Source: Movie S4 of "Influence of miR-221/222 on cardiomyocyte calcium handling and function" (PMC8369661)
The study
The authors transfect cultured heart muscle cells with mimics of the microRNAs miR-221 or miR-222, or with a negative control mimic, and test calcium handling and spontaneous contraction, with and without the β-adrenergic agonist isoprenaline (ISO).

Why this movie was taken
It is one of three 30 s recordings of a control-mimic culture (before ISO, then ISO 1 and ISO 2); this is ISO 1, taken about 2 to 2.5 min after changing the buffer to 10 µM ISO. The cells come from hearts of newborn wild-type C57BL/6 J mice (postnatal day 0–2), after about 7–8 days in culture, filmed at 37°C. Single panel, unstained, brightfield; no fluorescent marker. Such cultures contain cardiomyocytes and also other cells such as fibroblasts, which are not labelled here. No clock or scale bar is printed in the frames. The authors placed regions of interest by hand and measured motion with the software Myocyter.

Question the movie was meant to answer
What movement, if any, do the cells show in ISO, where in the field, and how often and how regularly?

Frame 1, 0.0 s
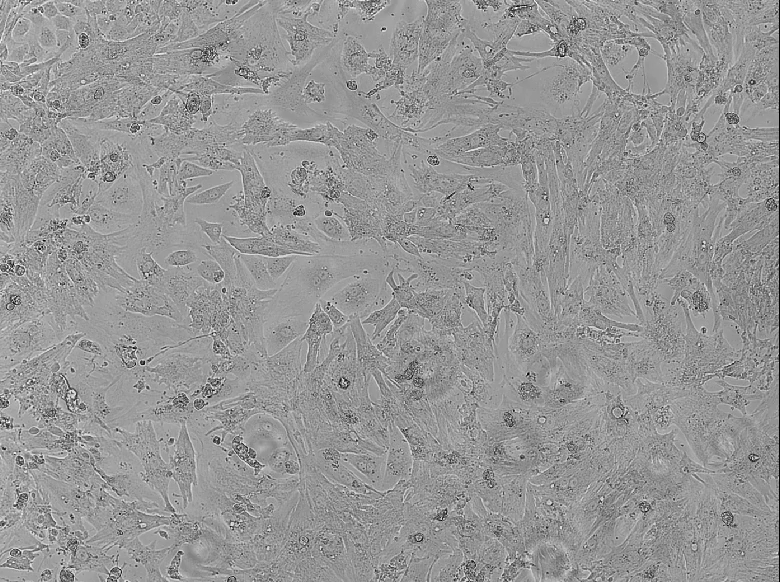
Newborn mouse heart cells have formed a patchy, mixed layer here after about a week in culture. Some cells are granular and compact, others broad and thin or spindle-shaped, and toward the right they pack into long aligned strands. Without a label, shape alone cannot separate cardiomyocytes from fibroblasts; the strands could be either or both. The dark, rounded granular bodies lying on the layer are probably dead or loosely attached cells, which can still be carried passively if a cell beneath them shortens.

In neonatal cardiomyocytes generally, spontaneous depolarisation opens L-type calcium channels, the entering calcium triggers release from the sarcoplasmic reticulum through ryanodine receptors, and the myofilaments shorten. SERCA then pumps calcium back and the cell relaxes. Gap junctions can pass the beat to neighbours, although the cell-free gaps here may interrupt that coupling. ISO normally acts through β-receptors, cAMP and PKA to speed pacing and calcium cycling, so the control-mimic culture gives the reference against which miR-221/222 effects are judged.

About two minutes into ISO, the layer remains attached and largely spread, with no obvious mass rounding or detachment. One still cannot show whether any cell is contracting or relaxed; rate, regularity and coupling must come from later frames.

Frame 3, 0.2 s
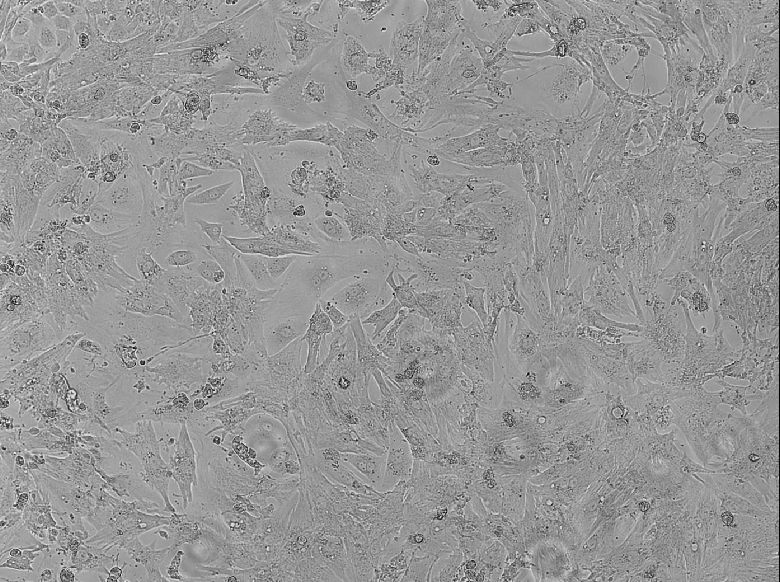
The culture contracts together at 0.2 s. Granular patches on the left, the spindle-shaped cells near the centre and the aligned strands on the right all shift within the same 0.1 s, by only one or two percent of a cell-patch length at most places, which is why the layer looks still at a glance. Broad thin cells between the patches hold their position, so this is not a movement of the whole dish.

A small, simultaneous pull in separate places suits cardiomyocytes firing as one network: an action potential passes through gap junctions, calcium is released in each cell and the myofilaments shorten. The strands therefore contain, or are pulled by, beating cells. In murine cardiomyocyte cultures excitation can travel at nearly 30 cm/s (PMC9541716), far too fast for its direction to be seen here. One beat gives no rate yet.

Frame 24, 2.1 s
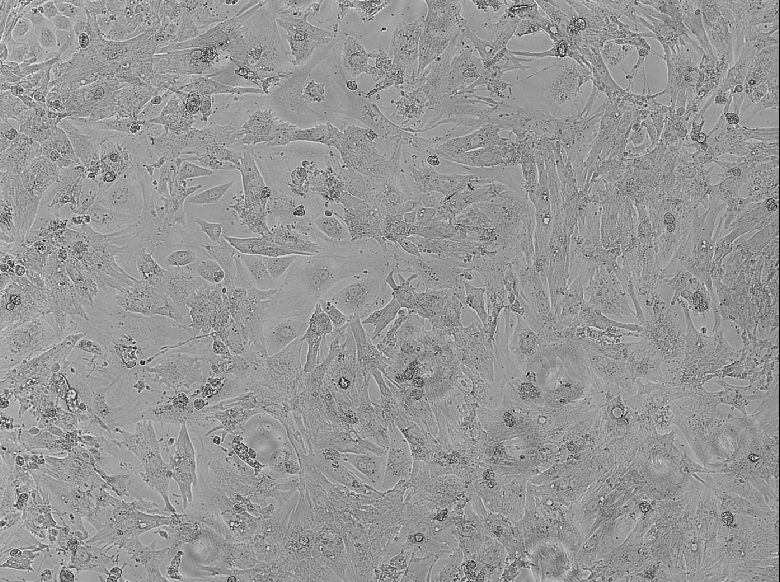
The layer beats rapidly. Six shared contractions follow between 0.2 and 2.1 s, at about 0.5, 0.7, 1.0, 1.3, 1.7 and 1.9 s, or 3.4 per second. Granular patches and right-hand strands twitch in step, and each twitch is over within about 0.1 to 0.2 s. Some beats look weaker, but this is probably because a brief twitch can peak between frames.

Such a fast, fairly even rhythm needs calcium to be cleared within a small part of each cycle. ISO is expected to help, because PKA phosphorylates phospholamban and frees SERCA to pump faster (PMC8333238), but these frames alone do not show how fast the cells beat without it.

One compact patch at the far left, carrying the two-lobed rounded body, twitches on its own schedule. It moves with the layer at 0.5 s, then about 0.1 and 0.2 s late, and makes five twitches to the layer's six. It is probably weakly coupled, or a slower pacemaker.

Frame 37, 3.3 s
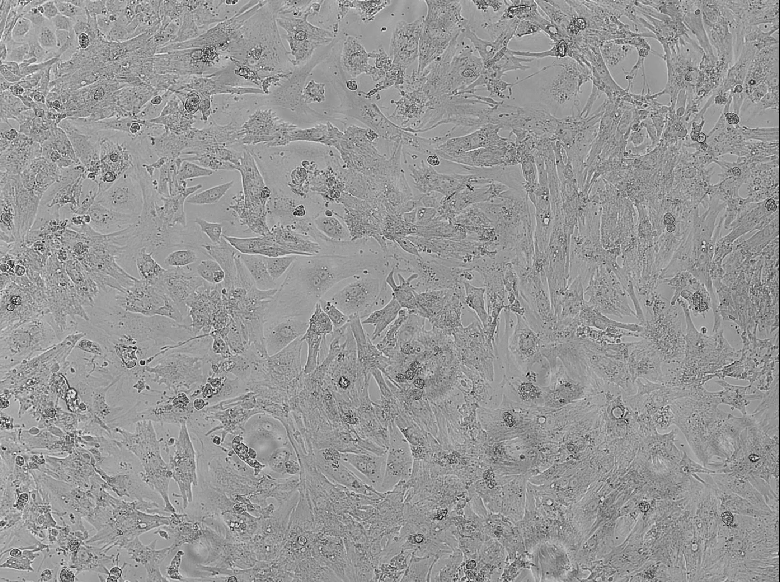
The layer keeps up its fast shared rhythm, contracting at about 2.2, 2.5, 2.8, 3.0 and 3.3 s. The intervals are now an even 0.28 s, or 3.6 beats per second, and this last moment catches the cells shortened. The granular patches draw inward and the strands on the right shift with them, so the electrical network spans both sides of the field despite the gaps and the thin, non-moving cells between.

An even rate shared everywhere is best explained by one dominant pacing site driving the rest through gap junctions. Neonatal mouse cardiomyocytes in culture have been reported to beat about three times per second without pacing (PMC6805901), so this rate is high but plausible.

The far-left patch with the two-lobed body gives only two clear twitches, near 2.5 and 2.9 s, with a third beginning at 3.3 s. It is skipping some of the layer's beats, as a poorly coupled group would.

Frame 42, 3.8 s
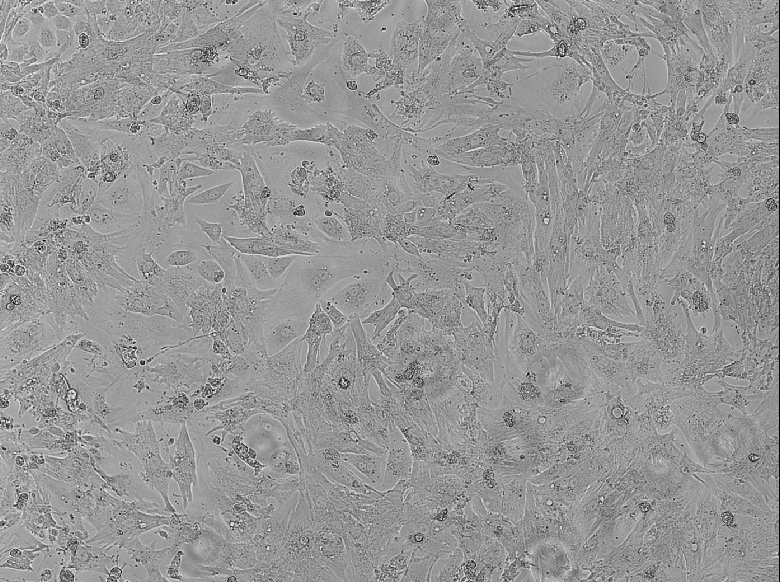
The layer relaxes from the contraction at 3.3 s, beats once more at about 3.6 s, and is at rest again by 3.8 s. Both sides of the field move together, and the granular patch with its thin process shortens and recovers like the rest. Relaxation within about 0.1 s implies quick calcium removal, probably by SERCA with help from sodium-calcium exchange.

The far-left patch with the two-lobed body twitches at about 3.4 and 3.7 s, each time roughly 0.1 s after the layer. A repeated lag in one direction suggests that it is being driven by its neighbours through a slow or narrow connection, although a separate pacemaker with a similar rate could look the same for a few beats. The broad thin cells still do not shorten.

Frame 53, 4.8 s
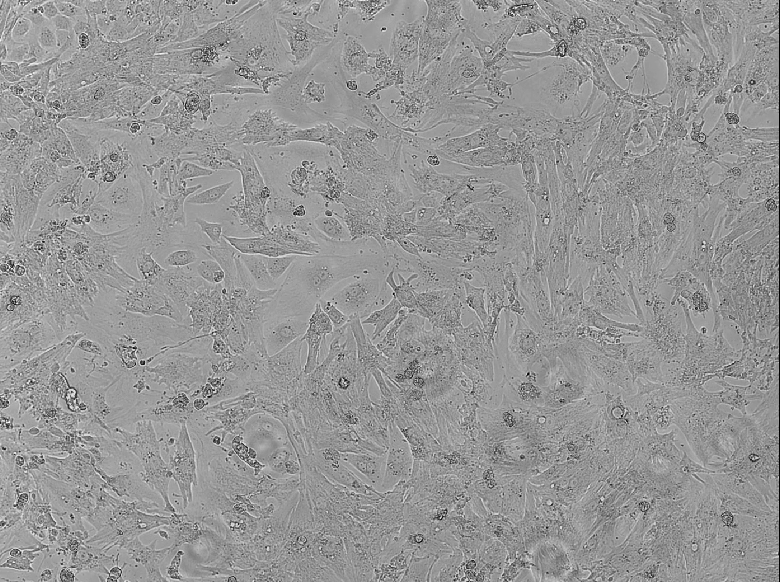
The layer contracts four more times, at about 3.9, 4.2, 4.5 and 4.8 s, or roughly 3.3 times per second. The first interval stretches to about 0.37 s before the rhythm returns to 0.28 s, a small irregularity of the kind expected when pacing arises from cultured cells and not from a sinus node. Patches and strands still move in step, so the pause belongs to the pacing source and not to one region.

The far-left patch with the two-lobed body twitches only at about 4.3 and 4.8 s, so it responds to roughly every second beat of the layer. Cells that are still refractory, or that receive too little current through a weak junction, would skip beats in this way. An independent, slower pacemaker remains possible.

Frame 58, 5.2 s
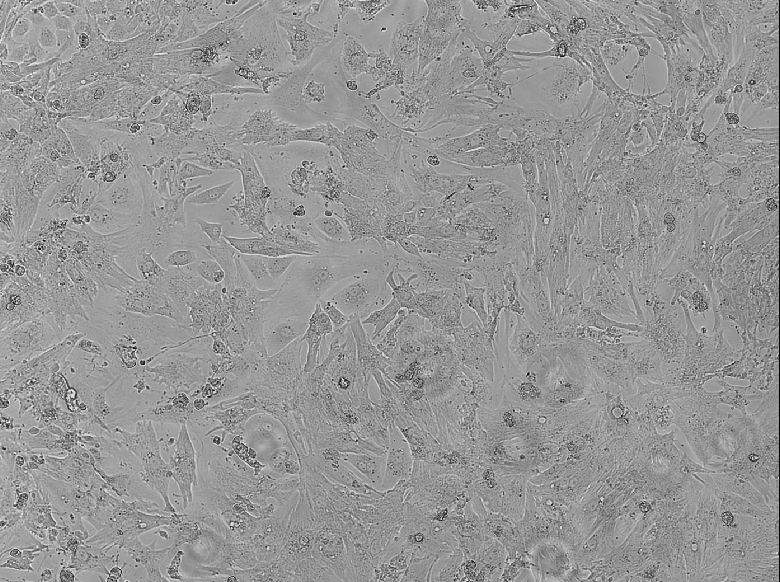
The layer beats once, at about 5.1 s, and has relaxed by 5.2 s. The granular patch that is joined to a small dark body by a thin process takes part: the patch and the root of the process are drawn in, while most of the process and the body at its far end stay put. The process is therefore slack enough, or stuck down firmly enough, to absorb the small pull, and the body beyond it is not contracting.

The far-left patch with the two-lobed body is caught shortened at 5.2 s, when the rest of the layer is already at rest. Its delay of nearly 0.2 s is as long as any so far, much longer than conduction through well-coupled cardiomyocytes should take over this distance, so it is either reached by a poor connection or firing by itself.

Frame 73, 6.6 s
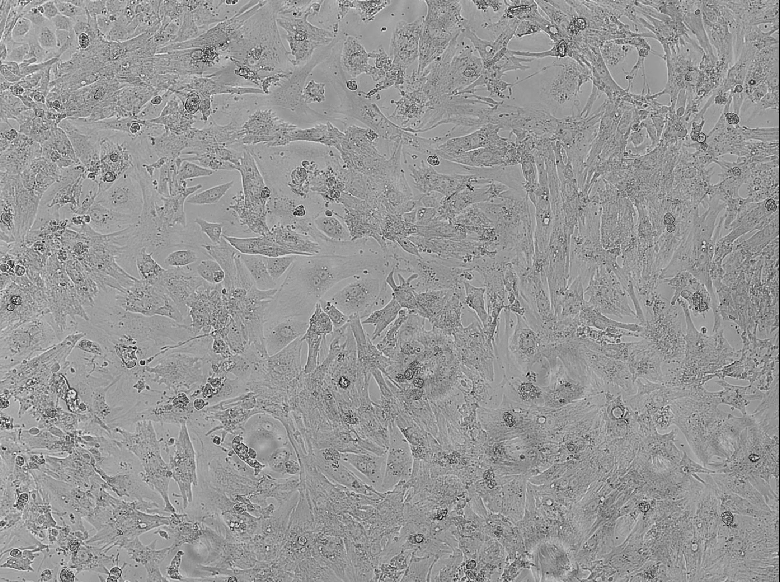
The layer begins to slow. It contracts at about 5.4, 5.8, 6.2 and 6.6 s, and the intervals lengthen from 0.28 s to 0.37 s and then 0.46 s, so the rate falls to about 2.5 per second. Patches on the left and strands on the right slow together, and the twitch itself stays brief, so what lengthens is the rest between beats. That points to slower diastolic depolarisation at the pacing site, or a switch to a slower site, with little change in how fast the myofilaments let go.

ISO should favour fast pacing, and nothing was visibly added to the dish here, so the cause is unknown; spontaneous rate swings are common in cardiomyocyte cultures.

The far-left patch with the two-lobed body skips the 5.4 s beat, then follows at about 5.8 and 6.3 s.

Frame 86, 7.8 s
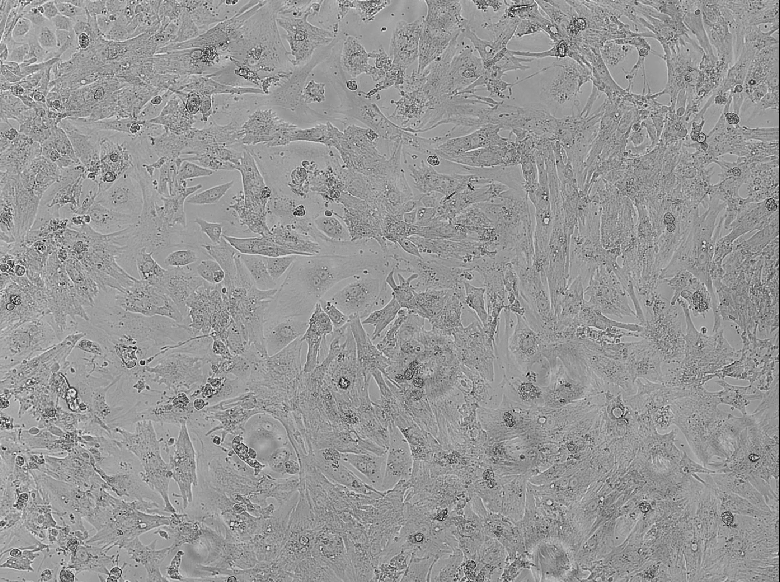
The layer slows further and rests for most of each cycle. It contracts at about 7.2 and 7.7 s, 0.55 s apart, or 1.8 beats per second, nearly half the rate of a few seconds earlier. Each contraction still takes in the patches and the strands alike, so the network has kept its coupling; only the pacing has changed.

The far-left patch with the two-lobed body twitches at about 6.8, 7.2 and 7.8 s. It now answers every layer beat, the first about 0.2 s late and the others within about 0.1 s. Longer rests give weakly driven cells more time to recover excitability, so a patch that skipped beats at the fast rate could follow at the slower one. This favours a poor connection over a wholly separate rhythm, though three beats are few.

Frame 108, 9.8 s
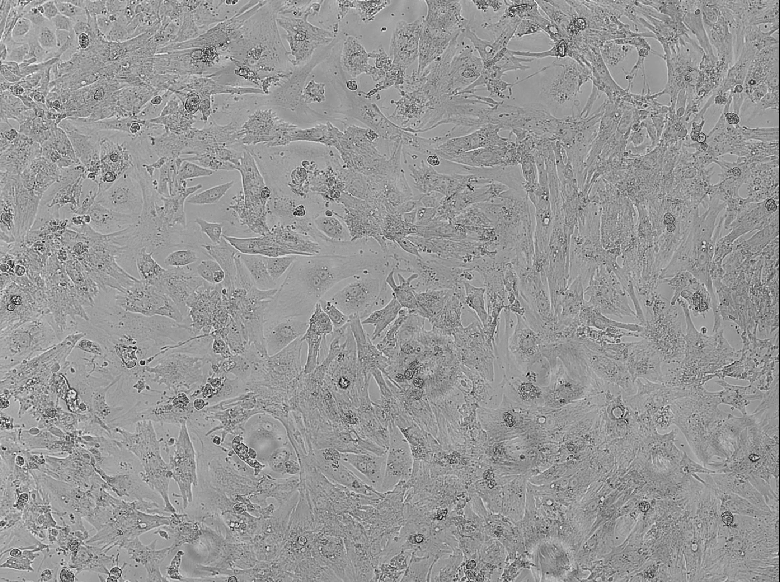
The layer continues its slower, now less even rhythm, contracting at about 8.3, 8.9, 9.3 and 9.8 s. The intervals range from 0.37 to 0.64 s, averaging about 1.9 beats per second. The last beat is caught at 9.8 s, with granular patches and strands shifted together. Uneven intervals shared by the whole field suggest that the pacing source itself is irregular, or that control passes between more than one source, because local failure of conduction would leave some regions behind.

One region does differ. The far-left patch with the two-lobed body twitches three times, at about 8.6, 9.1 and 9.75 s. The first two come well after the layer's beats, and the third comes slightly ahead of the layer. A patch that can fire first must have some pacemaking of its own, unless the order is blurred by the 0.1 s sampling, so it may be both weakly driven and spontaneously active.

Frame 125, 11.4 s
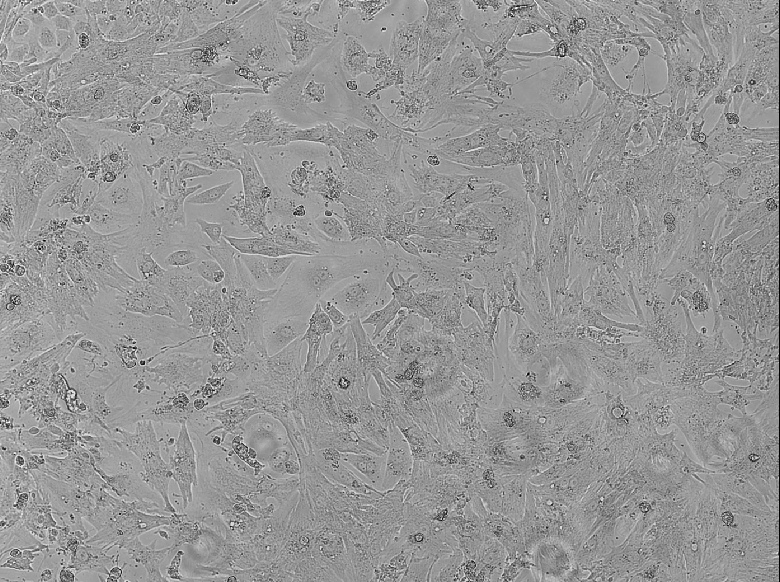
The layer contracts three times, at about 10.3, 10.8 and 11.2 s, with even intervals of 0.46 s (2.2 beats per second). Patches and strands twitch together and then lie still for most of the cycle, as expected when calcium is returned to the sarcoplasmic reticulum well before the next release.

The far-left patch with the two-lobed body twitches with the layer at 10.3 and 10.8 s, after a small extra twitch at about 10.1 s, and is caught shortened at 11.4 s, 0.2 s behind the layer's last beat. The extra twitch suits spontaneous firing or a local calcium release in this patch, and the late one suits slow activation from outside. Its neighbours are not pulled along visibly by either, so the patch is poorly coupled in both directions.

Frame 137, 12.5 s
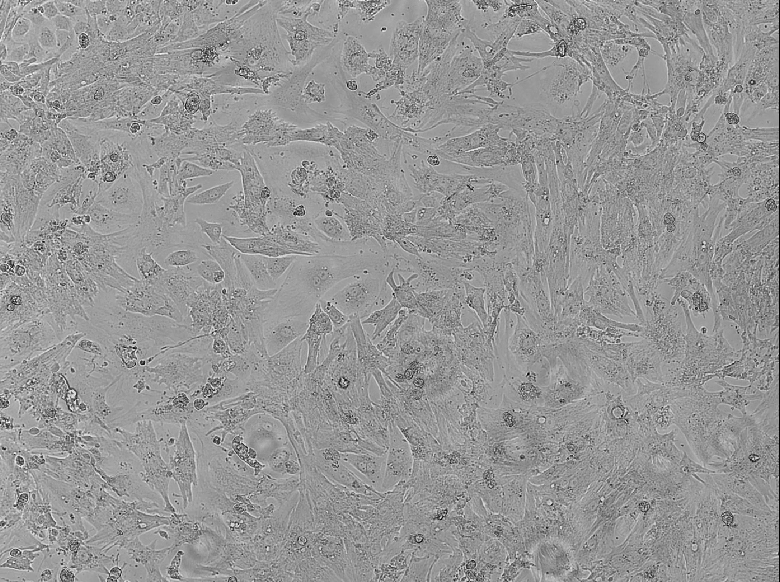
The layer beats on at about 2.4 per second, contracting at about 11.7, 12.1 and 12.5 s, with the last beat caught at full shortening. The granular patches draw inward and the strands shift in the same 0.1 s. Rounded bodies lying on the moving patches in the upper left and at the left margin are carried with them, so their movement reports the cardiomyocytes beneath.

The far-left patch with the two-lobed body follows the first two beats by about 0.1 s, at 11.8 and 12.15 s. A short, repeated lag means it is now probably being captured by the layer's pacing, as can happen when the driving rate suits its recovery time.

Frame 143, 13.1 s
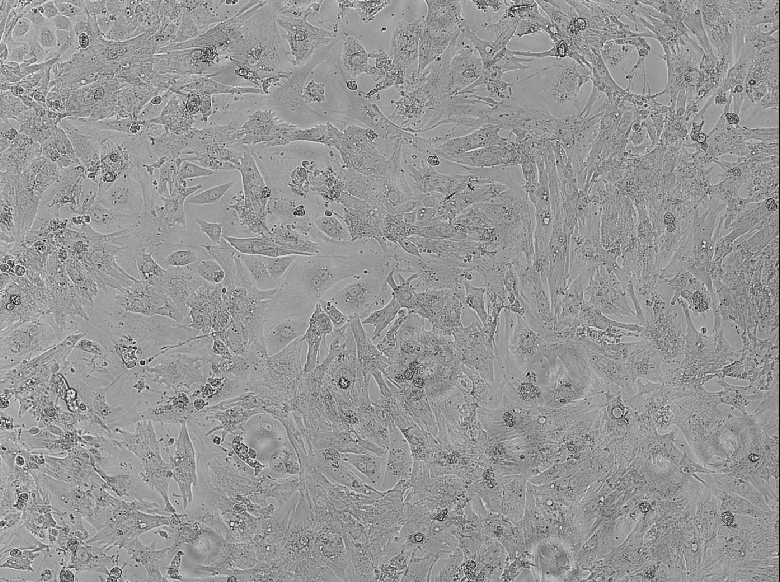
The layer relaxes from the 12.5 s beat, contracts again at about 13.0 s, and is at rest at 13.1 s. The spacing of 0.46 s keeps to the slower rhythm, and patches and strands again act together.

The far-left patch with the two-lobed body twitches at about 12.6 s and is caught shortened at 13.1 s, just after the layer has let go. It has now trailed the layer by about 0.1 s for several beats in a row. A steady lag favours activation from the surrounding network through a slow connection, and makes an independent rhythm less likely during this stretch.

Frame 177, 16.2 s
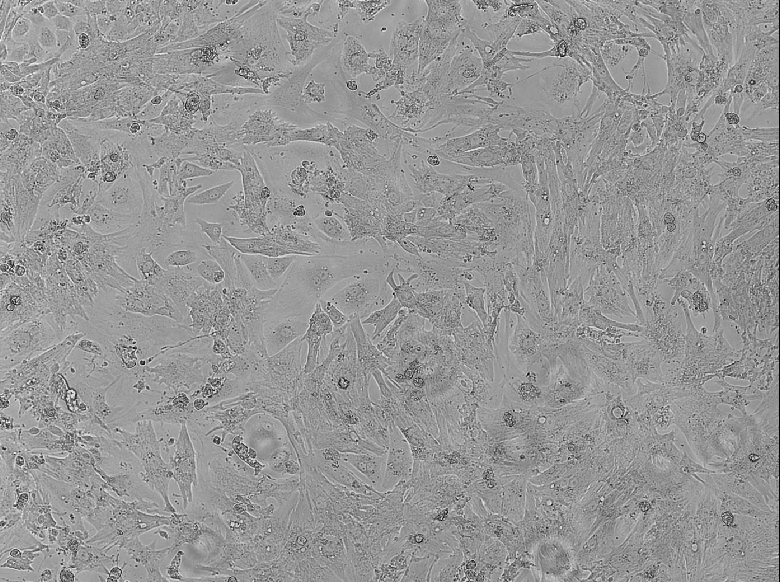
The layer contracts seven times, at about 13.3, 13.7, 14.2, 14.7, 15.2, 15.7 and 16.2 s, or roughly two per second. The 13.3 s beat comes early, only 0.28 s after the one before, and intervals then settle at 0.46 to 0.55 s. The early beat moves the patches and strands on both sides, so it spread through the network; it may be a premature impulse from a second site or just irregular pacing.

The far-left patch with the two-lobed body does not answer the early beat, but follows each of the next six within about 0.1 s. Failing after a short interval and recovering after longer ones is how cells behind a weak connection, or with a long refractory period, would behave. It strengthens the view that the patch is driven by the layer, if imperfectly.

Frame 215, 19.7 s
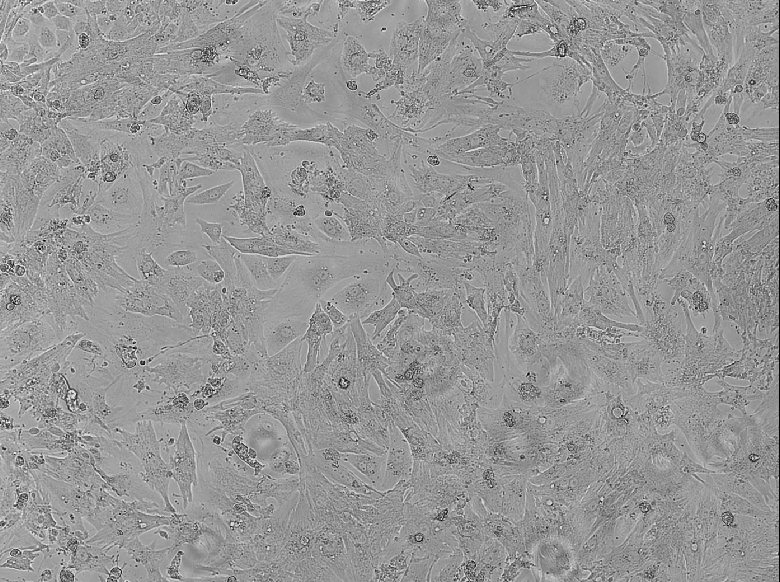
The layer keeps a moderately regular rhythm, contracting seven times between about 16.6 and 19.2 s at intervals of 0.37 to 0.55 s (2.2 per second), and is at rest at 19.7 s. Patches, spindle-shaped cells near them and right-hand strands shift by the same amounts from beat to beat, so neither coupling nor local shortening is visibly failing.

The far-left patch with the two-lobed body now answers every beat within about 0.1 s, with none skipped. At this rate the whole field behaves as one unit, probably paced from a single dominant site. The broad thin cells between the patches remain still. They are probably non-muscle cells, or too firmly spread to be pulled, and the beat passes around or through them.

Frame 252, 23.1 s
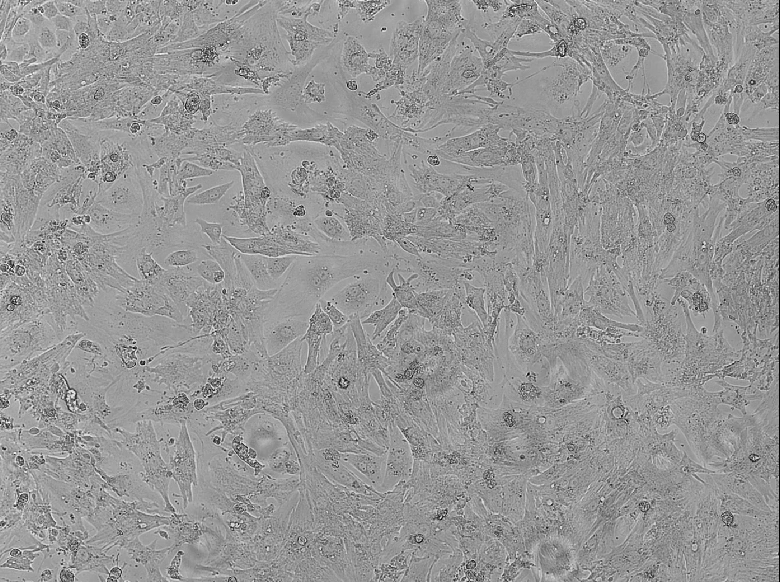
The layer speeds up again. Ten shared contractions fall between about 19.8 and 23.1 s. Intervals are mostly 0.37 s to begin with, include one pause of 0.55 s, and shorten to 0.28 s at the end, so the rate climbs from about 2.6 to over 3 per second. Because the twitch was already brief, the gain comes mainly from a shorter rest, meaning that the pacing cells reach threshold sooner.

ISO would act in this direction by raising cAMP and calcium cycling, but the culture also beat fast at the start of this recording with ISO present, so the swing cannot be put down to drug entry alone.

The far-left patch with the two-lobed body follows all ten beats within about 0.1 s, even as the rate rises.

